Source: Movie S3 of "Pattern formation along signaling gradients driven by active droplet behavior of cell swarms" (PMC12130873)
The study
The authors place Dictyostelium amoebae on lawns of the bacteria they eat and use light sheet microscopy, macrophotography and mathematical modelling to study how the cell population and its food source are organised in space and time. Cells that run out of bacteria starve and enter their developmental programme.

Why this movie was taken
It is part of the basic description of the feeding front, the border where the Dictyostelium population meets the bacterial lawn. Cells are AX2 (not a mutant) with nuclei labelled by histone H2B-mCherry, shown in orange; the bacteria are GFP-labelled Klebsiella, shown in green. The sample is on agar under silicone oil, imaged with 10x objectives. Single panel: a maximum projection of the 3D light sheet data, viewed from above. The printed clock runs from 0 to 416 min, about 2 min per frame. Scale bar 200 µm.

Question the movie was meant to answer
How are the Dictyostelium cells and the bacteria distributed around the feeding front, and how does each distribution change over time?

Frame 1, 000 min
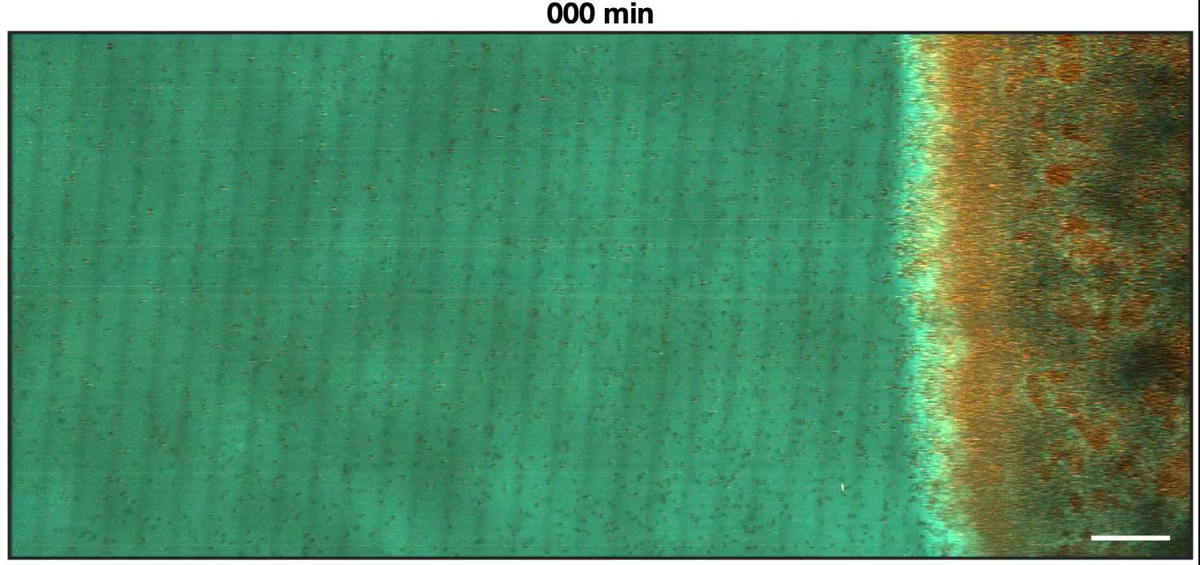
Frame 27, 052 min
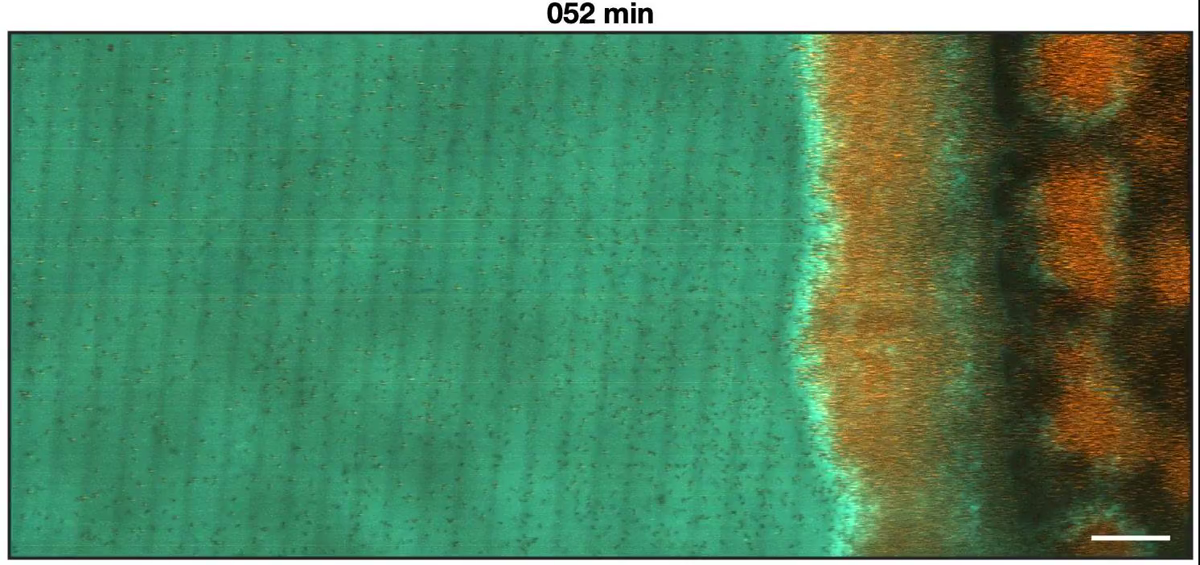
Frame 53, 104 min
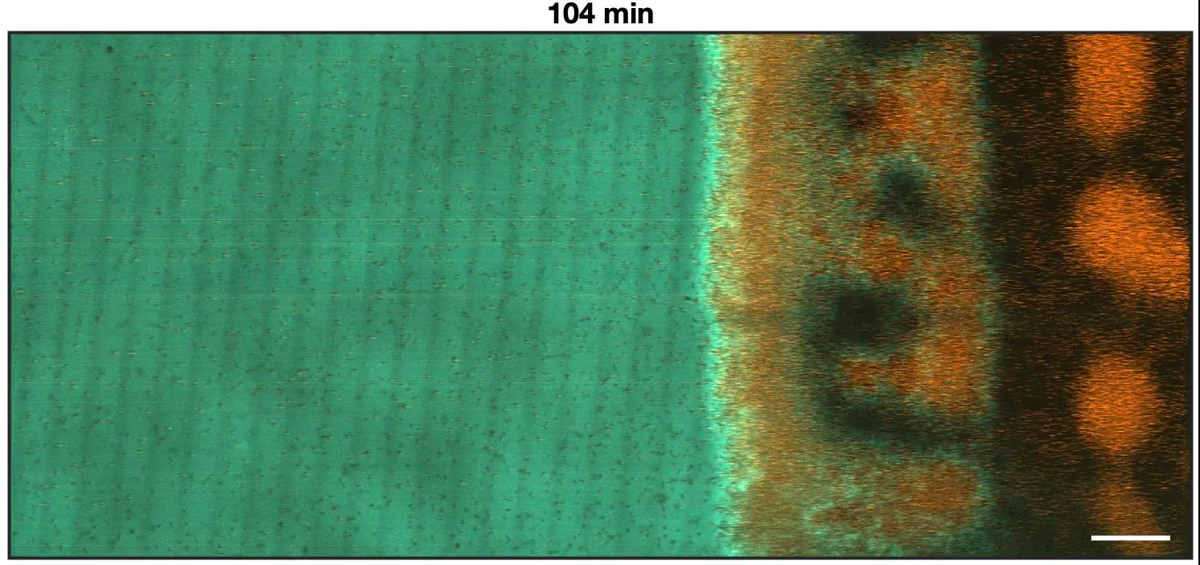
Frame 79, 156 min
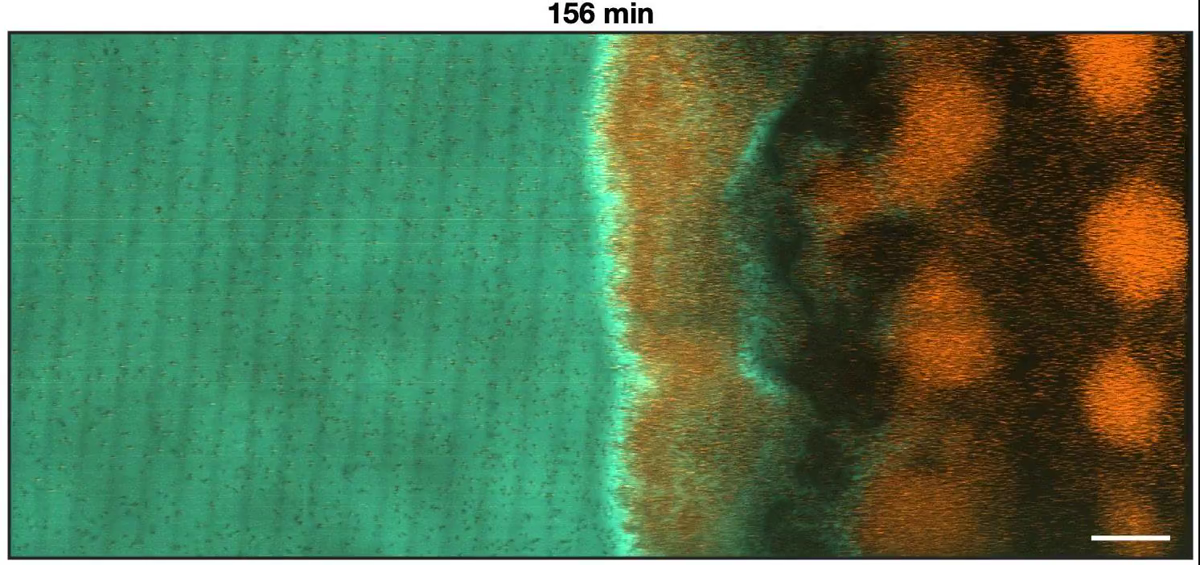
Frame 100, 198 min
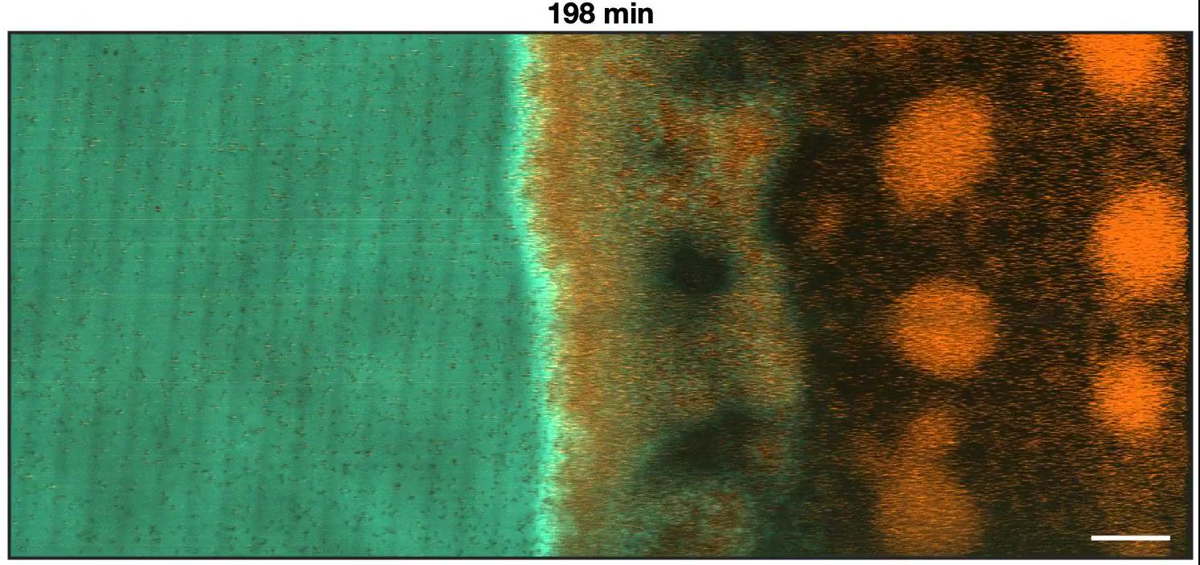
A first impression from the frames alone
The feeding band repeatedly sheds its rear half while the front keeps a nearly constant speed. Seen: the front moves at about 5 µm/min for 416 min, while gaps cut off the rear near 18, 120-130, 234 and 340 min, with a fifth nearly complete at 416 min. The shed cells become rows of mounds roughly 450-600 µm apart. Losing a large share of the population does not visibly slow the front. The background predicts feeding followed by starvation, not a moving population that periodically buds off parts of itself. Inference: front cells make and follow their own food-derived gradient by eating bacteria. The cohesive swarm behind can be driven only over a limited depth, and the excess rear detaches like a droplet. Growth would refill the band and set the cycle.

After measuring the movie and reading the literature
Feeding amoeba swarm drops clumps, keeps its pace
A band of amoebae eating its way across a bacterial lawn advances at about 5 µm/min while parts of its rear repeatedly break off as clumps, which is the main result of the paper the movie comes from.

Tests that cannot be run come first: nothing in this movie alters growth, adhesion or gradient, so the cause is untested here. Regular timing also came out against a broad claim. Only two of six strips across the band shed at even intervals (7 of 7 at 80-114 min); over all strips 8 of 13 intervals fall between 80 and 120 min.

What is seen is solid. The leading edge of the feeding amoebae crosses the lawn at 4.99 µm/min for nearly seven hours, R² 0.9996. Behind it, in six of six strips, the band lengthens and then loses its rear, 19 times in all. Losses group near 5, 100, 200, 300 and 390 min, and stay so over a reasonable range of thresholds, though not the highest. The abandoned cells round up in rows 433-592 µm apart. Each sharp loss removes about 34-42% of projected nuclear signal, an imperfect stand-in for cell number and less than half.

The front does not slow appreciably. Across 11 losses, speed rose in six, held in two and fell in three; the mean change was +0.35 ± 0.22 µm/min. The rise is larger than in time-shifted controls, so shedding may slightly speed the front, but the events are few and linked. A planted 20% slowing would have been detected; 10% gives a value within the event spread.

Clumps also appear in four of four other datasets, including a colony without acaA and four of four bacterial lines. A steady front was measured in one of these. Side views and cross-sections exclude a projection artefact. Lawn brightness does not predict where clumps form, while a planted 2% pattern would have been picked up; differences GFP does not show remain possible.

The source paper reports all of this. Fig. 1B shows this experiment, Fig. 2C plots its shedding cycles with a steady front and Fig. 2E states that independence from the minimum gradient. SI Figs. S3-S6 add clump fraction, length maps, critical size and velocities. The authors propose the reader's explanation: a growing, cohesive active droplet in a gradient it makes itself. Surface tension and growth are supported largely by their model and by strain and bacterial-density comparisons.

The nearest other paper I opened, PMC8378850, has a constant-speed ring in a self-made oxygen gradient, without clump shedding in the passages read. Nothing in the finding is new. One lead remains: where regular, shedding here is faster than the 4.35 h on thin lines, but the preparations differ.

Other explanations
(1) cAMP aggregation pulls off the rear: against, acaA- colony also sheds; 0.03. (2) Lawn patches set the splits: lawn GFP vs later clump density rho -0.087, 58% of shifted controls as large; a planted 2% modulation gave rho 0.35. Nutrients or thickness not visible in GFP remain untested; 0.05. (3) Display, focus or projection artefact: against, side view, height data and cross-sections show real separation; below 0.01. (4) Continuous Keller-Segel loss without cohesion: predicts no clumps, but fits scattered cells and the gradually losing strips; 0.04. (5) Gradient reversal alone sets timing: authors object that swarms first stay compact after reversal; no separating experiment; 0.08.

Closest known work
PMC12130873 (source, opened): same movie, phenomenon and explanation; nothing in the finding is left as new. PMC8378850 (opened, passages): nearest other paper opened; Dictyostelium ring in a self-generated oxygen gradient moves at constant speed (1.2 µm/min) and density, sustained by division, leaving cells behind; no periodic clump shedding in the passages read. PMC7066204 and PMC12410839: search summaries only.

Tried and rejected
Front slows after shedding: not seen on average, though 3 of 11 events did slow; slowing near 10% is hard to exclude by the spread of events. My first comparison, with single random windows (SD 0.84), was the wrong yardstick for a mean of 11; the shift test replaces it and hints at speeding up. Lawn pattern predicts clumps: no, with a working planted control. Regular interval everywhere: rejected, 8 of 13. The speed swing at 158 min came from the frame-80 glitch. Automatic scale-bar reading in S4 failed (it took the panel border), so its speed in µm is an eye estimate, about 6.4 µm/min.

